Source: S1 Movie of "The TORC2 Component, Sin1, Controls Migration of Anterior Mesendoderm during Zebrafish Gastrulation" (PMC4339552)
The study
The authors use the zebrafish embryo to ask what TORC2, a kinase complex containing Tor, does in cell migration in vivo. They reduce Sin1, a TORC2 component, with translation-blocking morpholinos at a dose that lets embryos reach the end of gastrulation, and study the prechordal plate, the anterior-most axial mesoderm, which leads the forming embryonic axis.

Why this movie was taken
It follows axis extension in whole living embryos during gastrulation. Both are Tg(-1.8gsc:GFP), in which GFP (green), under goosecoid regulatory elements, labels the prechordal plate and notochord; some dorsal endodermal cells also express it. Left panel (MoCtl): control morpholino. Right panel (MoSin1): sin1 morpholino. The white dashed line was added by the authors to mark the front of the prechordal plate. The printed clock runs from 00:00 to 02:58, most likely hours:minutes, about 2 min per frame. No scale bar is shown, and the embryo orientation is not labelled.

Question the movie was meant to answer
How does the position of the prechordal plate front change over time in each embryo, and do the two embryos differ?

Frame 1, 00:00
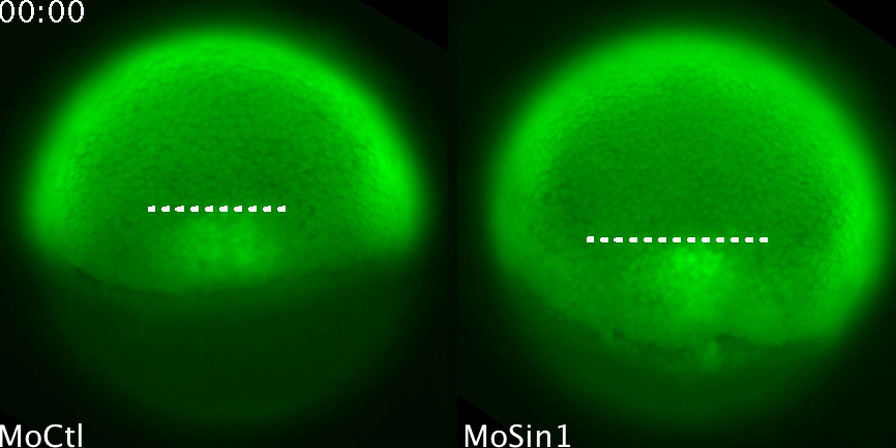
Both embryos are in gastrulation: a cap of blastoderm is spreading over the yolk toward the vegetal pole, while the prechordal plate has internalized at the dorsal margin and lies beneath the outer cell layer. In zebrafish, prechordal plate cells normally migrate as a cohesive group toward the animal pole, using actin-rich protrusions and cadherin contacts, with the notochord precursors extending behind them. TORC2 is known from other cells to act on the cytoskeleton through kinases such as Akt and PKC, so lowering Sin1 tests whether this migration needs the complex in vivo.

The goosecoid reporter marks a short, broad patch of axial mesoderm just inside the margin in each embryo, which suggests that internalization is under way and the axis has barely begun to extend. Its presence in the Sin1 morphant shows that the reporter-positive tissue still forms there. The weaker glow over the whole blastoderm is probably background or low-level reporter signal.

The starting points are not identical: the morphant's blastoderm already covers more yolk, its margin is more uneven, and its plate front lies farther from the animal pole. Slight differences in stage or tilt could explain this, so each front's own advance is the fairer comparison.

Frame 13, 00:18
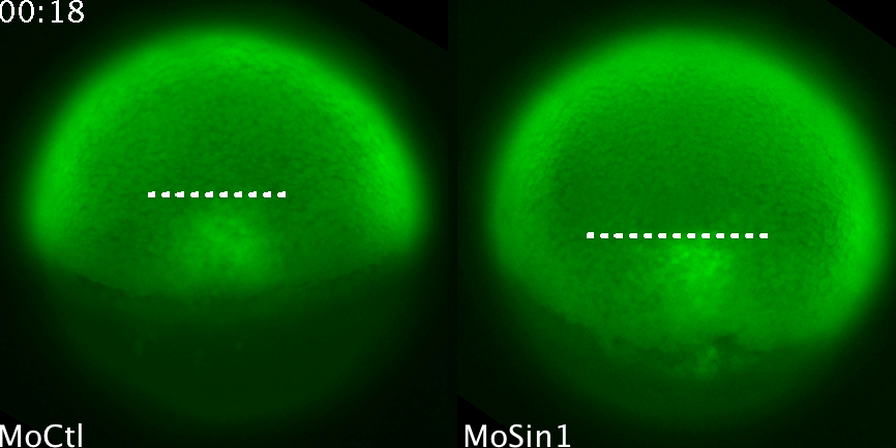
The control prechordal plate starts to move away from the margin toward the animal pole, and the Sin1-depleted plate also begins to advance, with at most a doubtful lag. The authors' line moves up by nearly 4% of the embryo's width in the control and only about 1% in the morphant. The edge of the labelled tissue itself gains about 2% and 1.5%, so much of that difference may lie in where a faint leading edge is marked. The control's blastoderm margin shifts slightly the other way, toward the vegetal pole, so the plate is migrating within the embryo; a rolling embryo would carry both the same way.

In the morphant, the line moves only in the second half of the interval, and the step is small for such a blurred edge. The labelled cells still form a coherent patch, so there is no gross scattering or loss of the tissue.

Slower cell movement or poorly aligned protrusions would be expected if TORC2 supports actin-driven migration, but single-cell behaviour is not resolved here. With one embryo each and unmatched starting stages, this short interval does not yet establish a migration defect.

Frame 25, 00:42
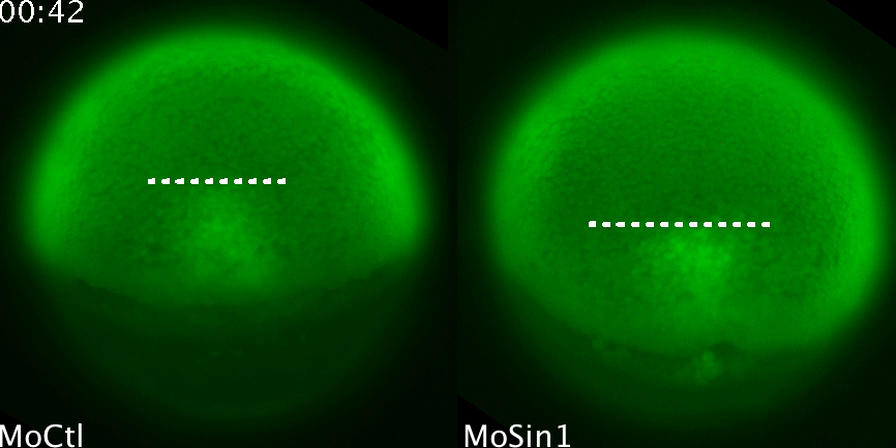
Both prechordal plates are now moving toward the animal pole, and the control plate begins to pull ahead. Its labelled edge advances by about 4% of the embryo's width, against about 2.5% for the Sin1-depleted one, while the control's dorsal margin shifts slightly toward the vegetal pole. Labelled axial tissue therefore stretches between a migrating front and a margin still undergoing epiboly.

The authors' line shows a smaller difference, a little over 3% against just under 3%. In the morphant it moves mostly in two small steps, near the start and near the end, which more likely reflect re-marking of a blurred edge than jerky migration. Sin1-depleted cells can still migrate in the right direction, perhaps because knockdown is partial or other pathways drive motility.

The morphant's labelled cells remain grouped. An isolated faint spot ahead of its front may be a dorsal endodermal cell or a separated plate cell; the reporter cannot distinguish them.

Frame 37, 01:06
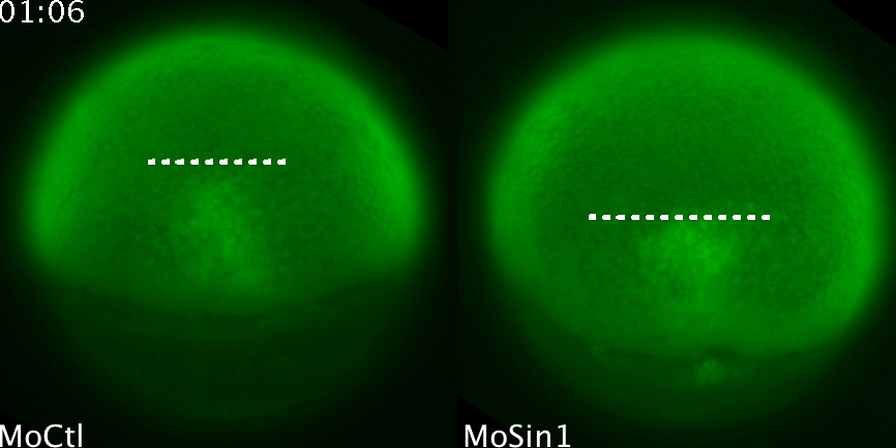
The control prechordal plate again outpaces the Sin1-depleted one. Its marked front advances by about 5% of the embryo's width, fastest in the middle of the interval and then slowing, while the marked morphant front gains about 2%, mostly in small increments. The edge of the labelled tissue itself gains about 3% and 2%, so the lag over this interval is probably milder than the line suggests. The direction of the difference is the same by either measure, which strengthens the case for slower net migration in this morphant.

Behind the control front, the reporter-positive tissue becomes longer and slimmer. Convergence and extension of notochord precursors probably contribute, alongside the plate's own migration. In the morphant, a broad, compact plate now sits ahead of a narrower labelled stalk reaching toward the margin, so an axis is forming but remains short.

Both margins edge vegetally, so epiboly continues in the morphant and a general arrest of gastrulation is unlikely. Reduced TORC2 activity could weaken protrusions or their orientation, but slower extension of the following axis or an unmatched stage could also contribute.

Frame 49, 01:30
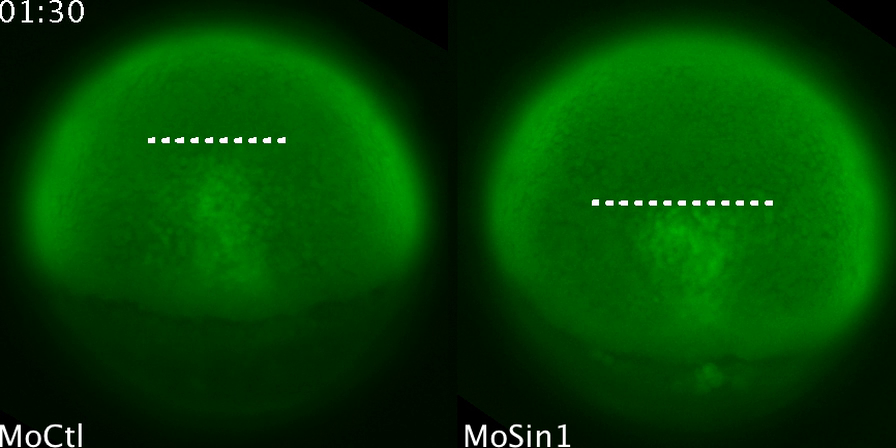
Both prechordal plates keep migrating toward the animal pole, the Sin1-depleted one more slowly. The marked control front gains about 5% of the embryo's width and the morphant's about 3.5%; the edges of the labelled tissue gain about 4% and 2%, so the morphant covers between half and two-thirds of the control distance. The control line makes about half its gain in the first 8 minutes, but the labelled edge does not show that burst, so it is probably marking and not a fast bout of migration. Sin1-depleted cells can therefore sustain directed movement at reduced net speed, perhaps because residual TORC2 or parallel pathways support basal motility.

In the control, the labelled axis lengthens as a slim column, while the morphant plate stays compact and broad with a clearer narrow stalk behind it, consistent with notochord precursors extending in both. Both margins creep slightly vegetally, so epiboly continues.

A labelled cluster just vegetal to the morphant's dorsal margin moves with that margin; it could be dorsal forerunner cells, which normally travel there (PMC4958335), but the reporter cannot confirm this.

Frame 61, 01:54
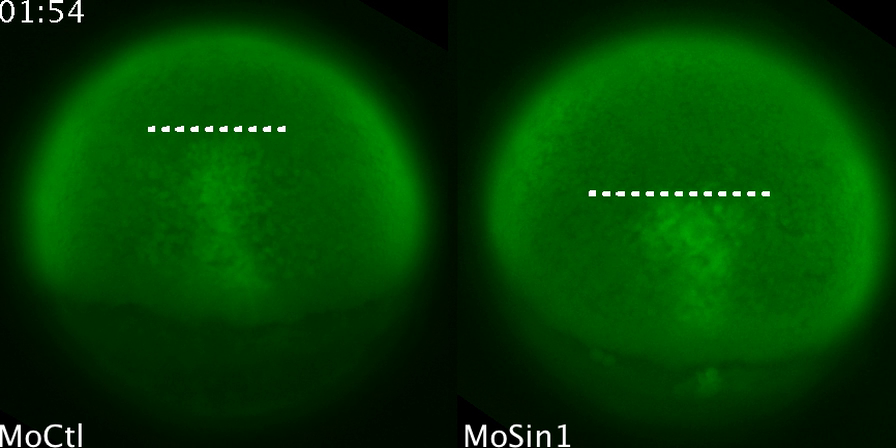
Both prechordal plates continue toward the animal pole, but the labelled tissue separates them more than the authors' line does. The marked control front gains about 3% of the embryo's width and the Sin1-depleted front about 2.5%, nearly level until 01:50, with almost half of the control gain added in the last 4 minutes. The edge of the control's labelled tissue advances by about 4.5%, about twice the morphant's 2%, and does so without a late jump, so the line here probably catches up with tissue that had already moved. Since the start, the marked morphant front has covered a little under 60% of the control distance.

In the control, the labelled axis now runs as a slender column from the front almost to the margin, consistent with continuing convergence and extension. Labelled cells scattered beside it have become distinct and may be dorsal endoderm. The morphant plate stays broad and compact above a short stalk, so its cells remain cohesive while the axis lags.

Both dorsal margins descend slightly, which again argues against a general gastrulation arrest. The labelled cluster beyond the morphant margin travels vegetally about as far as that margin, as forerunner cells would, though its identity stays unproven.

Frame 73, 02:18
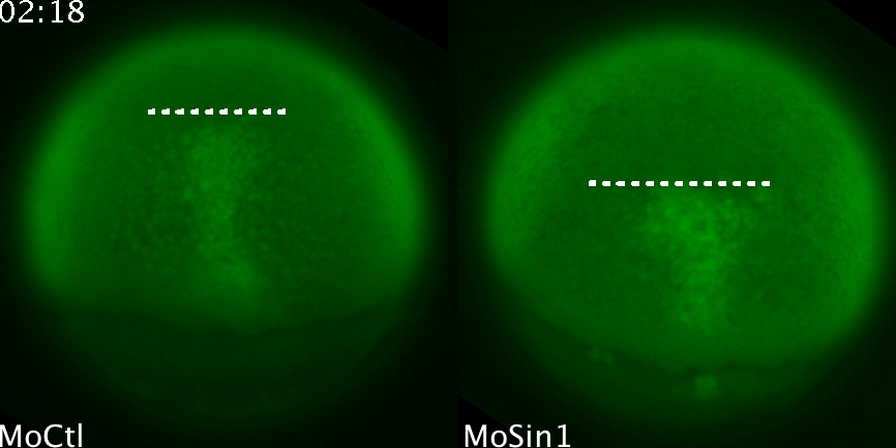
The control prechordal plate keeps its lead. Its marked front advances by just over 4% of the embryo's width toward the animal pole, against under 3% in the Sin1 morphant. The control gains most of this by 02:10, with a brief pause, then slows. The marked morphant front hardly changes for about 8 minutes, then creeps forward; its labelled edge moves slightly even in the first part, so Sin1-depleted tissue still makes directed progress.

In the control, a bright spot within the labelled axis, probably one cell or a small group, moves animalward nearly as far as the front from 02:06 on, so the advance reflects moving tissue and not just re-marking. Labelled cells scattered beside the axis may be dorsal endoderm.

The morphant plate still caps a narrower stalk that has lengthened slightly, consistent with continuing convergence and extension. Both dorsal margins descend slightly, and the cluster beyond the morphant margin moves with its margin again, which modestly favours forerunner cells. Weaker motility or poorer orientation remains plausible, but neither is resolved here.

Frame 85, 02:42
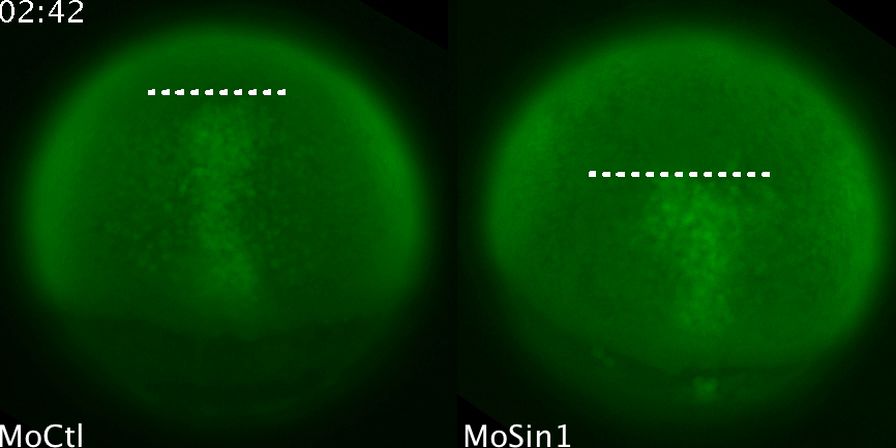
The prechordal plate is still migrating toward the animal pole in both embryos, and the Sin1-depleted plate again covers less ground. The marked control front advances by nearly 5% of the embryo's width, against just over 2% in the morphant; the edges of the labelled tissue gain about 4% and 3%, so the deficit lies somewhere between half and a quarter. Both marked fronts make more than half their gain in the first 8 minutes, but the control's labelled edge gains little then and catches up later, so that tempo is not reliable. A general reduction in net speed fits the morphant best. The control front now lies on the curved animal region, where foreshortening could make its advance look smaller.

The control's labelled axis lengthens behind its front as a slim column. The morphant's remains short and continuous, with a more ragged outline around the plate, so cohesion appears broadly preserved. Both margins descend only slightly, so the deficit is not simply arrested epiboly. Weaker or poorly oriented protrusions after TORC2 loss would probably produce this slow but correctly directed advance, though slower axial extension remains possible.

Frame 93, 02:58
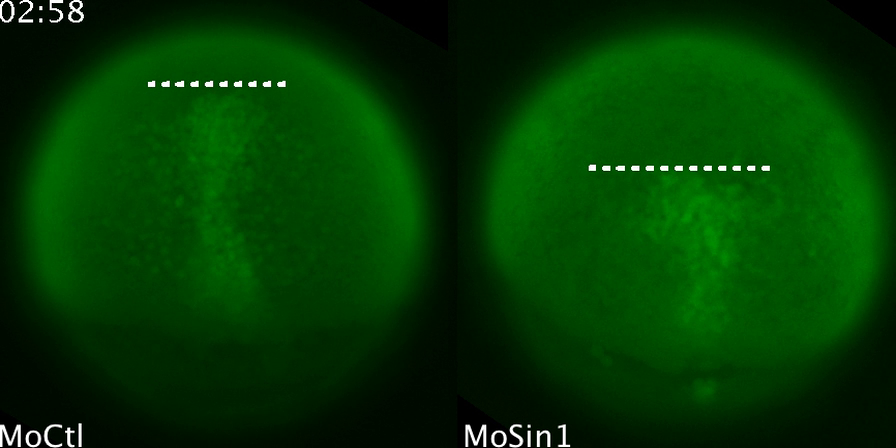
The prechordal plate keeps migrating animalward in both embryos over these last 16 minutes. The marked control front gains about 2% of the embryo's width and the Sin1-depleted front about 1.5%, both in small increments. The morphant is moving at about its usual pace, so it has not stalled. The control looks slower than before, but its plate now climbs the curved animal side; allowing for the curvature, it still advances nearly twice as fast as the morphant and close to its own average rate.

In the control, the axis narrows behind a broader plate, consistent with continuing convergence and extension. A labelled spot beside it, possibly an endodermal cell, drifts vegetally while the front moves the other way, which argues against the embryo simply rolling. The morphant keeps a broad plate on a short, narrow stalk. Its cells stay largely together, although the plate's outline is ragged and a few labelled cells are strung out on one side.

Over the whole movie, the marked morphant front covers a little under 60% of the control distance. Sin1 depletion thus accompanies slower, not misdirected, net advance, as expected if TORC2 supports actin-driven motility. One embryo each, unmatched starts and unresolved cells leave stage, slower axial extension and morpholino side effects open.

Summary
During zebrafish gastrulation, prechordal plate cells internalize at the dorsal margin and normally migrate as a cohesive group toward the animal pole (PMC6365057). The notochord precursors extend behind them, while epiboly spreads the blastoderm over the yolk. At 00:00 both embryos have a short, broad patch of goosecoid-reporter-positive tissue near the margin. The control plate advances throughout, and by 01:30 a narrowing axis trails it. By 02:18 a slender column runs almost to the margin, and by 02:58 the plate reaches the curved animal region.

The Sin1-depleted plate moves in the same direction but more slowly. By 02:18 it forms a broad, cohesive plate on a short stalk, and it remains so at 02:58, with a ragged outline. The authors' line moves unevenly over short intervals, but the labelled edge of the morphant creeps forward at a fairly even pace, so a general slowing fits better than a loss of fast bouts. TORC2 probably supports this migration through actin-based protrusions, which this movie does not resolve. In another movie of the study, Sin1-depleted plate cells placed in an untreated plate look rounder and less protrusive than control cells, which agrees.

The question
Both fronts move toward the animal pole, and they differ. From 00:00 to 02:58 the marked control front advances by about 32% of the embryo's width and the Sin1-depleted front by about 18%, a little under 60% as far. The edges of the labelled tissue themselves gain about 28% and 17.5%, a little over 60%. Allowing for the embryo's curvature, which hides part of the control's late advance, the marked fronts travel about 41 and 21 degrees of arc, so the morphant covers about half. The gap widens through 00:42, 01:30 and 02:18, so the unequal starting positions alone do not create it.

The movie answers clearly for these two embryos, but only partly for the effect of Sin1 loss. There is one embryo per condition, stage or tilt may differ, and the authors' line marks a blurred edge, so it is unreliable for single intervals. The cause, whether cell migration, axial extension or morpholino side effects, is not resolved.

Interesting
1. By 02:18 and 02:58 many labelled cells lie scattered beside the control axis, but few can be made out beside the morphant's. A failure of endoderm to form or disperse is unlikely to explain it: in another movie of the study, endodermal cells are tracked beside the axis in both a control and a sin1 morphant, and the authors report unaltered migration. Focus, stage or reporter level is a better guess. Test: count and track *sox17*-positive cells in stage-matched embryos.

2. The morphant plate stays broad on its short stalk. Slow leading cells might pile up, or convergence might be weak. In the study's nuclear-tracking movies, plate cells in the morphant follow shorter, more winding paths than in the control, still mostly animalward, which favours poor migration of the plate itself. The shape is clear, but its cause is uncertain. Test: compare such tracks across plate and notochord in several embryos, and follow Sin1-depleted plates moved into control embryos and the reverse.

3. The morphant's dorsal margin descends only about half as far as the control's, and a labelled cluster, possibly dorsal forerunner cells, which normally travel at the dorsal leading edge (PMC4958335), moves just ahead of it. Epiboly may be mildly slowed, which would make the defect less specific to the plate. Foreshortening explains little of this, because along the curved surface the margins still move about 10 against 18 degrees, but confidence is low with one embryo each and unmatched stages. Test: measure epiboly laterally in many embryos, stain the cluster for forerunner markers, and rescue with morpholino-resistant *sin1* mRNA.

